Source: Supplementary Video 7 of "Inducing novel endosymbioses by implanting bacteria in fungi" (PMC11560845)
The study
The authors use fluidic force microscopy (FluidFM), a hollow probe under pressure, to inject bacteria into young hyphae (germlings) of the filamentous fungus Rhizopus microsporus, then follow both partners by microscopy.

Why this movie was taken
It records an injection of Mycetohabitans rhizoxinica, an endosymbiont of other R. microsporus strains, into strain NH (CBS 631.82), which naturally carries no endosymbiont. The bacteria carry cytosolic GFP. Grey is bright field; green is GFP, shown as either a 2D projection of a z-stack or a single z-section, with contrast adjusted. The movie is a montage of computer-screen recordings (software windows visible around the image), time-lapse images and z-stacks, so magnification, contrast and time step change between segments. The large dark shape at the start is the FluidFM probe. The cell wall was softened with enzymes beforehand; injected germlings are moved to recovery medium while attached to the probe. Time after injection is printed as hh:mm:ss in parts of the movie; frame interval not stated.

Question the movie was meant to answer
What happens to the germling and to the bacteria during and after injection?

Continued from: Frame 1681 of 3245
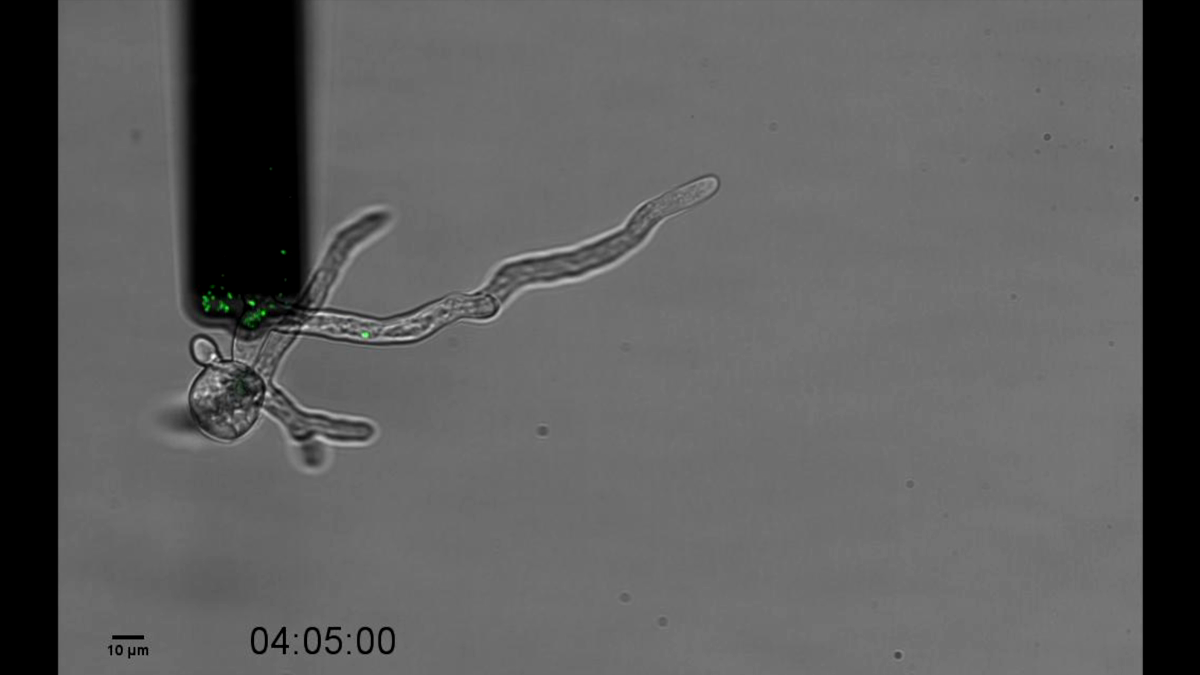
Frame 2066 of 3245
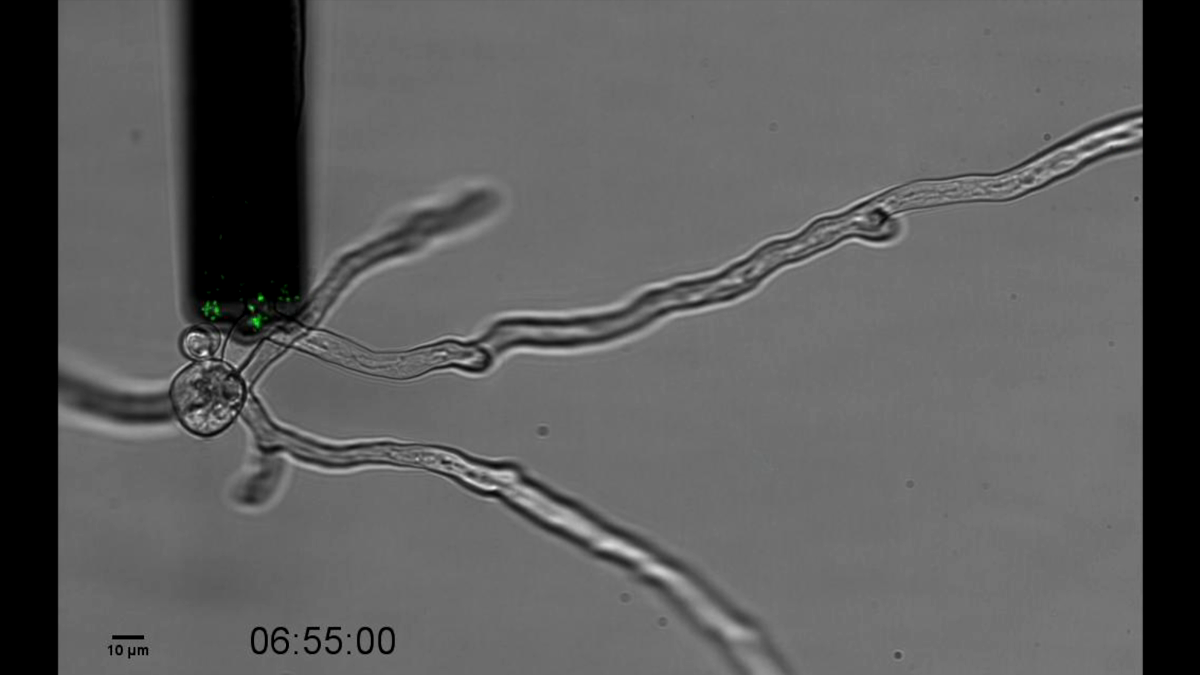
The germling is now a spreading young mycelium, and the travelling *M. rhizoxinica* lengthens and probably divides inside it. The main tip gains about 118 µm by 5 h, then leaves the field. A second hypha accelerates from about 1 to over 2 µm/min, and the blurred shape beside the spore proves to be another long hypha, while the shorter branches largely stall. Vesicle supply probably favours a few dominant tips.

The bacterium moves both ways. It advances about 30 µm by 4 h 50 min, then falls back about 27 µm in 10 min, most of it within one 5 min step, while the tip is still extending away. It advances again, slips back about 20 µm around 5 h 50 min, and then travels more than 150 µm toward the tip, to the edge of the view at 6 h 50 min. A steady growth-driven flow cannot explain the long backward runs; reversing flow or host motors could. The companion recording of this strain, in which bacteria outpace the bulk flow in both directions, favours motors.

Its GFP outline lengthens from about 2 µm at 4 h to nearly 3 µm by 6 h 30 min, and at 6 h 50 min becomes bent and two-lobed, matching the captions 'elongated' and 'divided'. One continuously followed cell becoming a touching pair makes division likely, so the cytosol of this non-host strain probably supports bacterial growth. GFP at the probe end shows no clear expansion.

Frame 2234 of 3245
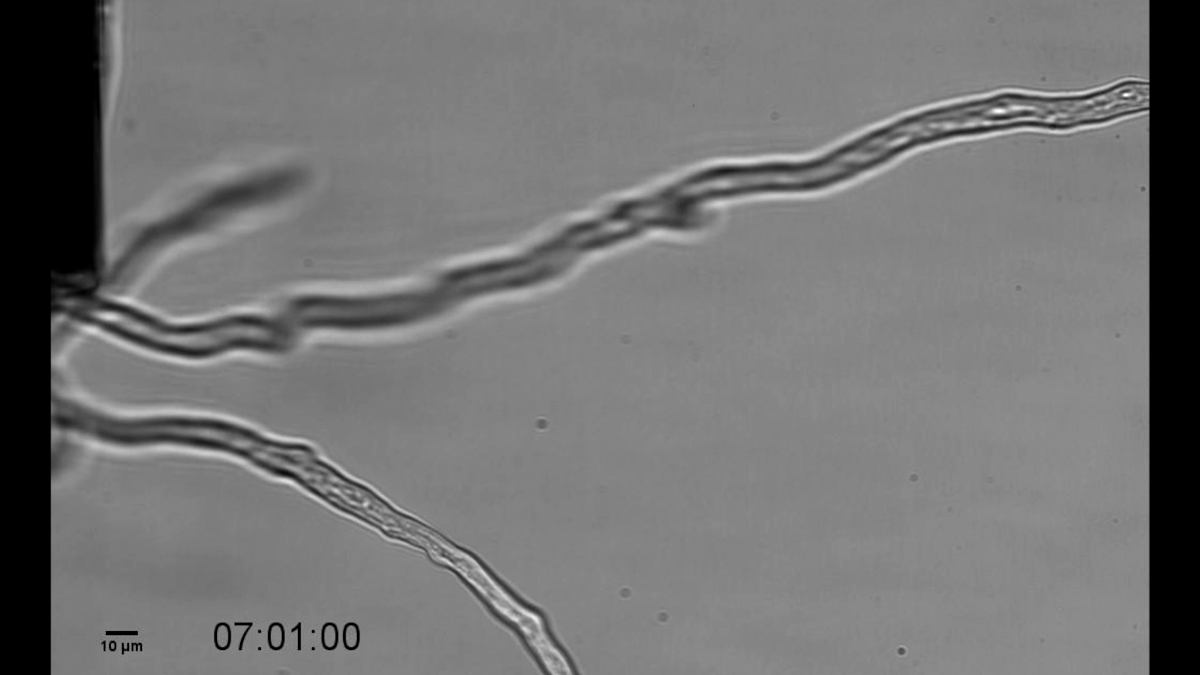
The travelling *M. rhizoxinica* now appears as two separate cells, which strengthens the case that it has divided inside the living hypha. At 7 h 01 min, about 300 µm from the probe, one GFP-labelled cell comes into focus, then a second lies about 8 µm farther toward the tip. The nearer one fades first, then the other. With the clock fixed, this is a series of focal planes through the sloping hypha, so the pair sits at slightly different depths and the final absence of GFP is not bacterial loss.

Eleven minutes earlier they were a touching, two-lobed body, so the daughters have separated quickly; independent transport of each cell or unequal flow could pull them apart. It is less likely that the second injected bacterium caught up, although it could no longer be followed near the wound.

The surrounding cytoplasm is granular, with elongated clear compartments that are probably vacuoles, and the hyphal wall looks intact. This single time point shows no obvious host damage and gives no measure of further growth.

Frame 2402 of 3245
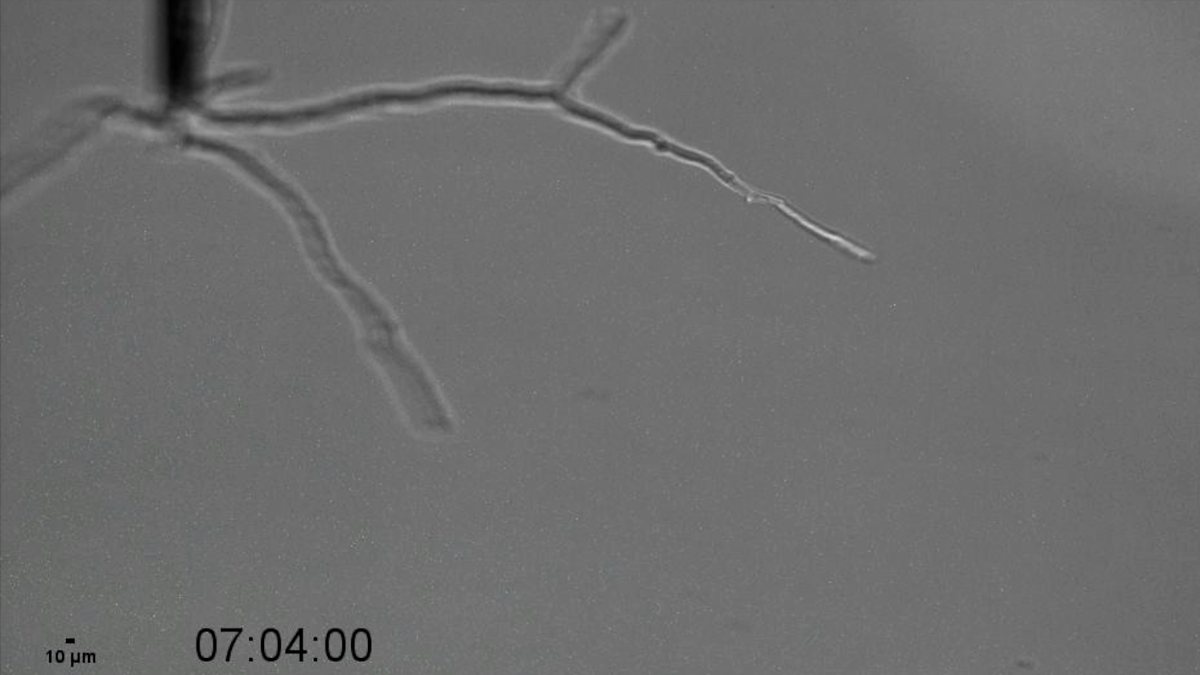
The injected germling has become a small mycelium, and the two *M. rhizoxinica* cells are still travelling out along its main hypha. At 7 h 04 min three long hyphae radiate from the spore and probe. The main one runs roughly 750 µm and forks about halfway along; another reaches roughly 450 µm, and the third leaves the field. From about 55 µm at 2 h 58 min, the main hypha has averaged nearly 3 µm/min, so growth sped up further. The long arms beside short, stubby branches support the idea that a few dominant tips receive most of the vesicles.

In the focal planes that cut this part of the hypha, two GFP spots about 15 µm apart lie roughly 320 µm from the probe. Three minutes earlier they were about 8 µm apart and slightly nearer, so the cells continue to separate and advance toward the tip. The fork lies only some 60 µm ahead; the daughters could enter either arm, so their fate may depend on transport there.

With the clock fixed, these are focal planes through sloping hyphae: the GFP of the pair and at the probe end fades with focus, not through bacterial loss, and no growth is recorded here.

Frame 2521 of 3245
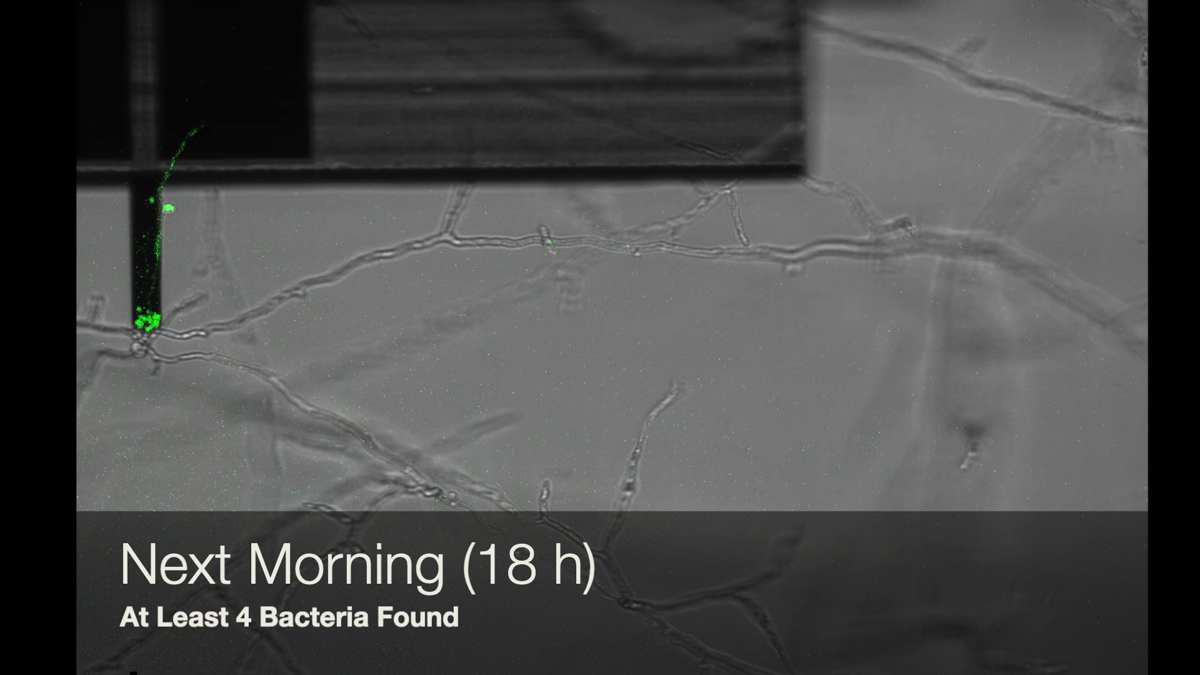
The germling has become a branching mycelium by 18 h, so injection and its bacterial passengers have not stopped the fungus from growing. Over the unrecorded 11 h or so since the last view, the main hypha passed its former tip and now reaches beyond the field, about 1.25 mm from the probe. New side branches and other blurred hyphae fill several depths.

A faint GFP-labelled spot lies on the main hypha at a short side branch, roughly 500 µm from the probe. The fork is recognisable about 380 µm out, where it was at 7 h 04 min. If the spot is *M. rhizoxinica*, a cell from the pair last seen about 320 µm out, or its descendant, has passed the fork and lies some 120 µm along the main arm. The caption's "at least 4" suggests further division from the two injected, but I cannot count four here. So few cells in so much hypha suggests slow division, though others may be outside view.

The brighter GFP cluster at the probe end is probably mainly leftover inoculum. The curved GFP trail along the shaft could be channel bacteria or cells in a hypha over the probe.

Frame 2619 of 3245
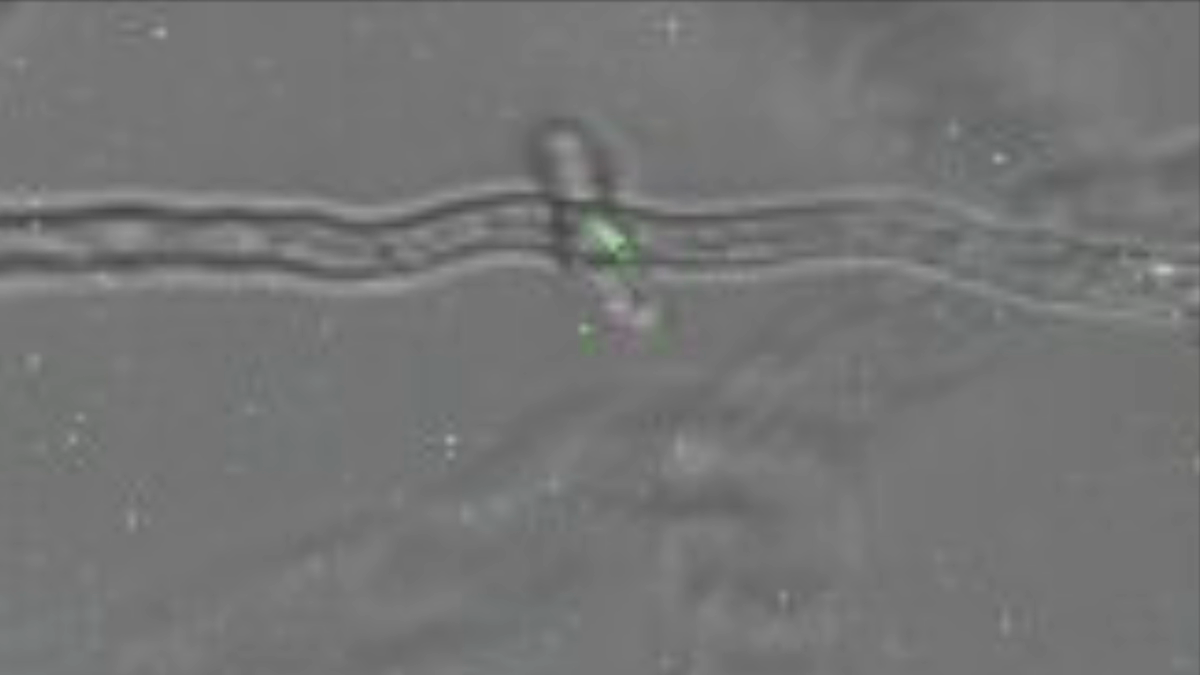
No new growth is recorded here, because the movie only magnifies the same 18 h view; what it adds is better evidence that *M. rhizoxinica* persists in this non-host fungus. The GFP spot on the main hypha is now a compact, slightly elongated body between the hyphal walls, where a short structure crosses or branches from it. One bacterium, or two lying close together, would fit, but the pixels are too coarse to tell. Fainter GFP specks lie on the hypha roughly 120 µm farther from the probe and could be more bacteria, though similar specks of noise lie in the medium.

The hypha keeps smooth, parallel walls and shows no local swelling or collapse. Clear, elongated compartments, probably vacuoles, occupy it on the probe side. The bacterium may have been trapped at the junction, where streaming slows or divides. A dark line beside it could be a septum, but may equally be the edge of the crossing structure.

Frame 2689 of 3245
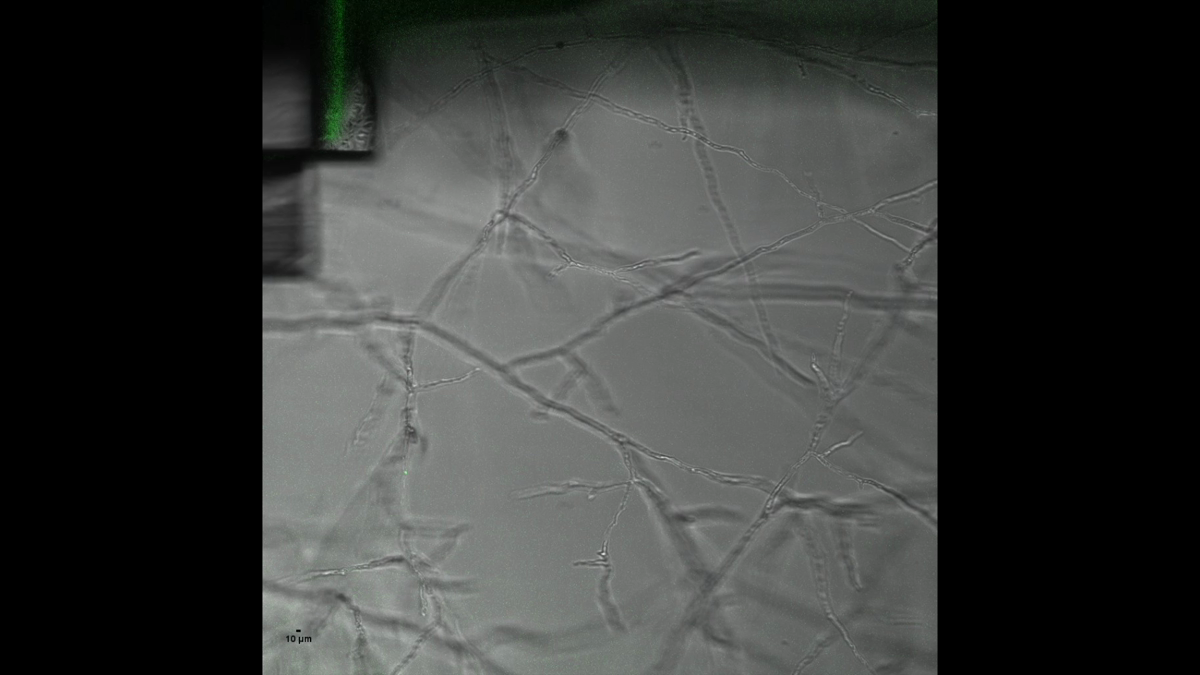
At higher magnification the *M. rhizoxinica* at the 18 h junction looks like one short rod, not a resolved pair, so this site gives no new evidence of division. It lies where a short branch emerges from or crosses the hypha, beside a rounded compartment, probably a vacuole. Several more rounded bodies pack the stub. The bacterium may be lodged among vacuoles in a slow-flowing side branch, although overlap leaves its host compartment uncertain. The dark line I suggested might be a septum now fits the branch's edge better. The view is a still, so it does not test movement.

The wider view then shows a dense mycelium, with hyphae forking and overlapping at many depths across about 1.4 mm. With no clock shown, I cannot give a growth rate. A faint GFP spot on a hypha roughly 700 µm from the probe may be a bacterium. The strong GFP stays along the probe, probably leftover inoculum, and no bacterial bloom is visible in the medium.

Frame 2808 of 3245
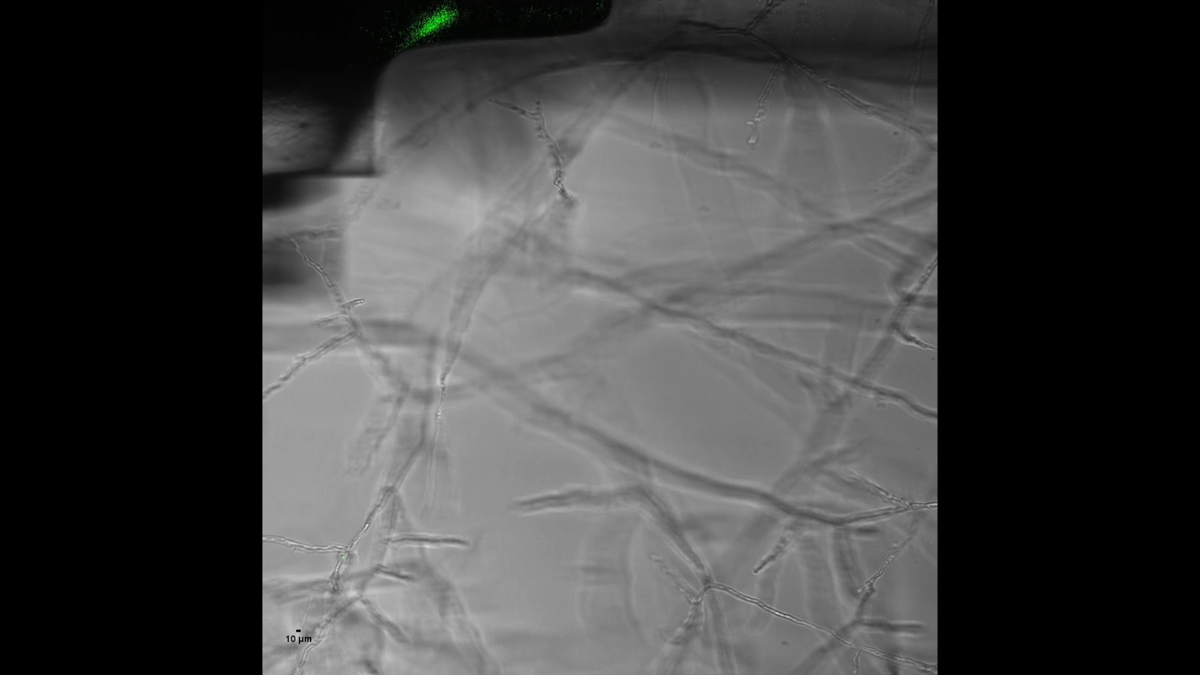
The mycelium shows no measurable new growth here; the new information is where one probable *M. rhizoxinica* cell lies. Magnifying the same still shows that the GFP spot about 700 µm from the probe is compact and well above the surrounding noise. It lies along a thin hypha, roughly 80 µm from a dark, crowded node of branches. This strengthens the case for a bacterium, though one cell cannot be distinguished from two touching. Transport through the connected cytoplasm probably brought it or its ancestor into this distant branch, but a still image cannot show its route or whether it remains mobile.

The view then changes to hyphae at other depths in much the same area. The thick hyphae blur while finer branches sharpen, and several short stubs keep their length, so this is mainly refocusing. The spot's disappearance is therefore not evidence of bacterial death. Besides a bright patch over the probe, probably residual inoculum, a very faint GFP spot now shows at a fork about 200 µm from where the first one lay, so it may be another cell. The fungus has filled a three-dimensional space with few detectable bacteria, consistent with slow or limited multiplication, although each focal plane misses many hyphae.

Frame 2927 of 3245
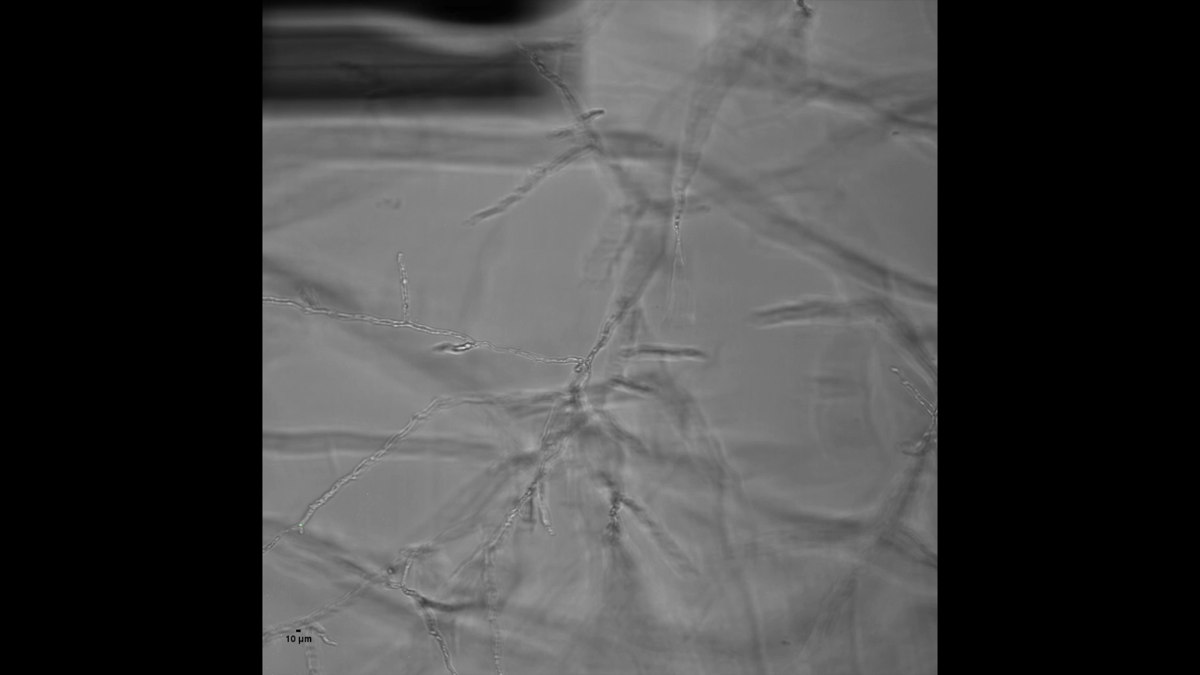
Another probable *M. rhizoxinica* cell sits far out in the mycelium. Enlarging the still strengthens the faint, compact GFP spot at a fork where a thin hypha meets a thicker one, about 1 mm from the GFP patch over the probe. It keeps its place on the hypha as the still is magnified and stands clear of the noise. The cell or its ancestor must have been carried there through the connected cytoplasm, by flow or by host motors. Like the 18 h bacterium, it lies at a junction, where movement may split and slow, but two examples cannot establish trapping.

The shifted view then shows what lies beyond the fork: a node from which fine hyphae radiate and branch again, some crowded with granules or small vacuoles. This may be rhizoid-like, as *Rhizopus* makes root-like clusters for anchorage and absorption, or ordinary feeding branches. Recognisable stubs beside the node keep their length, so no growth is measured. GFP is no longer evident at the fork, but focus or display changes could hide it.

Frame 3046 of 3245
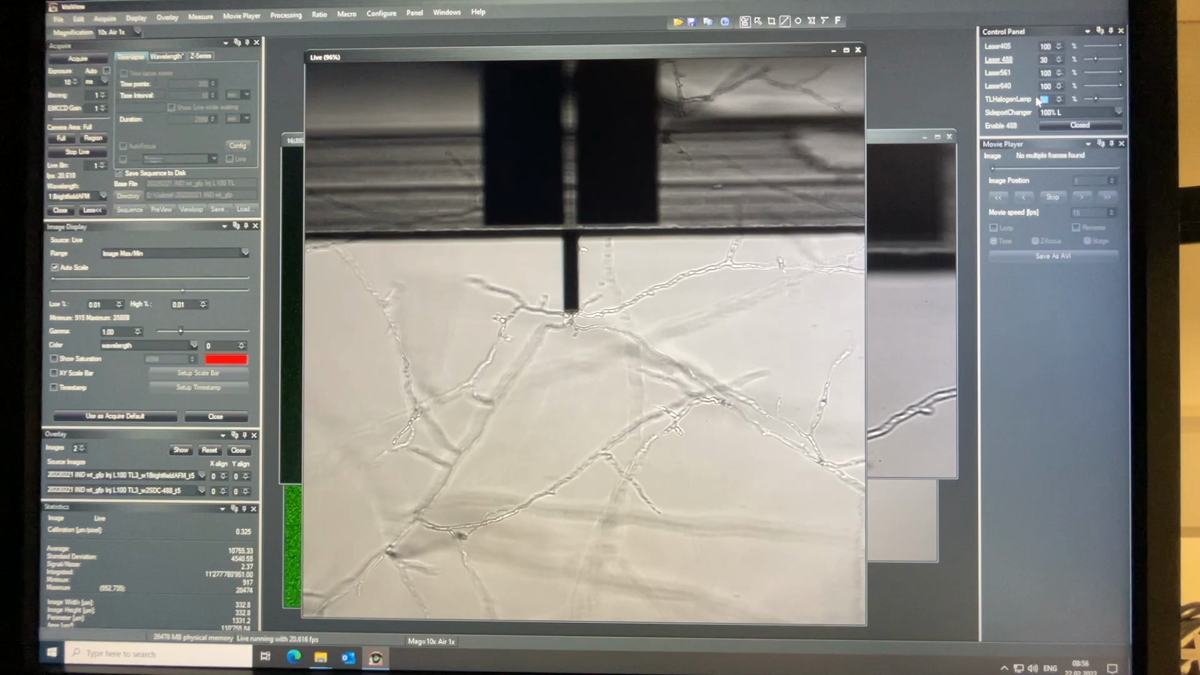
Another GFP spot, probably *M. rhizoxinica*, sits in a fine branch roughly 600 µm from the node I called possibly rhizoid-like. It comes into view only as the same still is magnified, so it has not just arrived. It lies where a granular, vacuole-rich hypha narrows and gives off a short stub. One bacterium or two touching would fit. This view overlaps the previous one, and the spot lies about 640 µm from the fork where the last bacterium sat, in a different branch. Unless that cell moved so far between exposures, this is another one. With the spots at the 18 h junction, along the thin hypha and at the fork, four separate places now carry a probable bacterium, which fits the caption's "at least 4" and suggests division beyond the two injected.

The live view then shows the mycelium apparently still joined to the probe, with several branched hyphae radiating from its tip. They keep distinct, smooth outlines with no widespread collapse, so the fungus has probably built its whole network around the old injection site. If this is the same individual, the wound has long since stopped limiting growth. No GFP channel is shown, so bacterial persistence cannot be judged here, and no growth is measured.

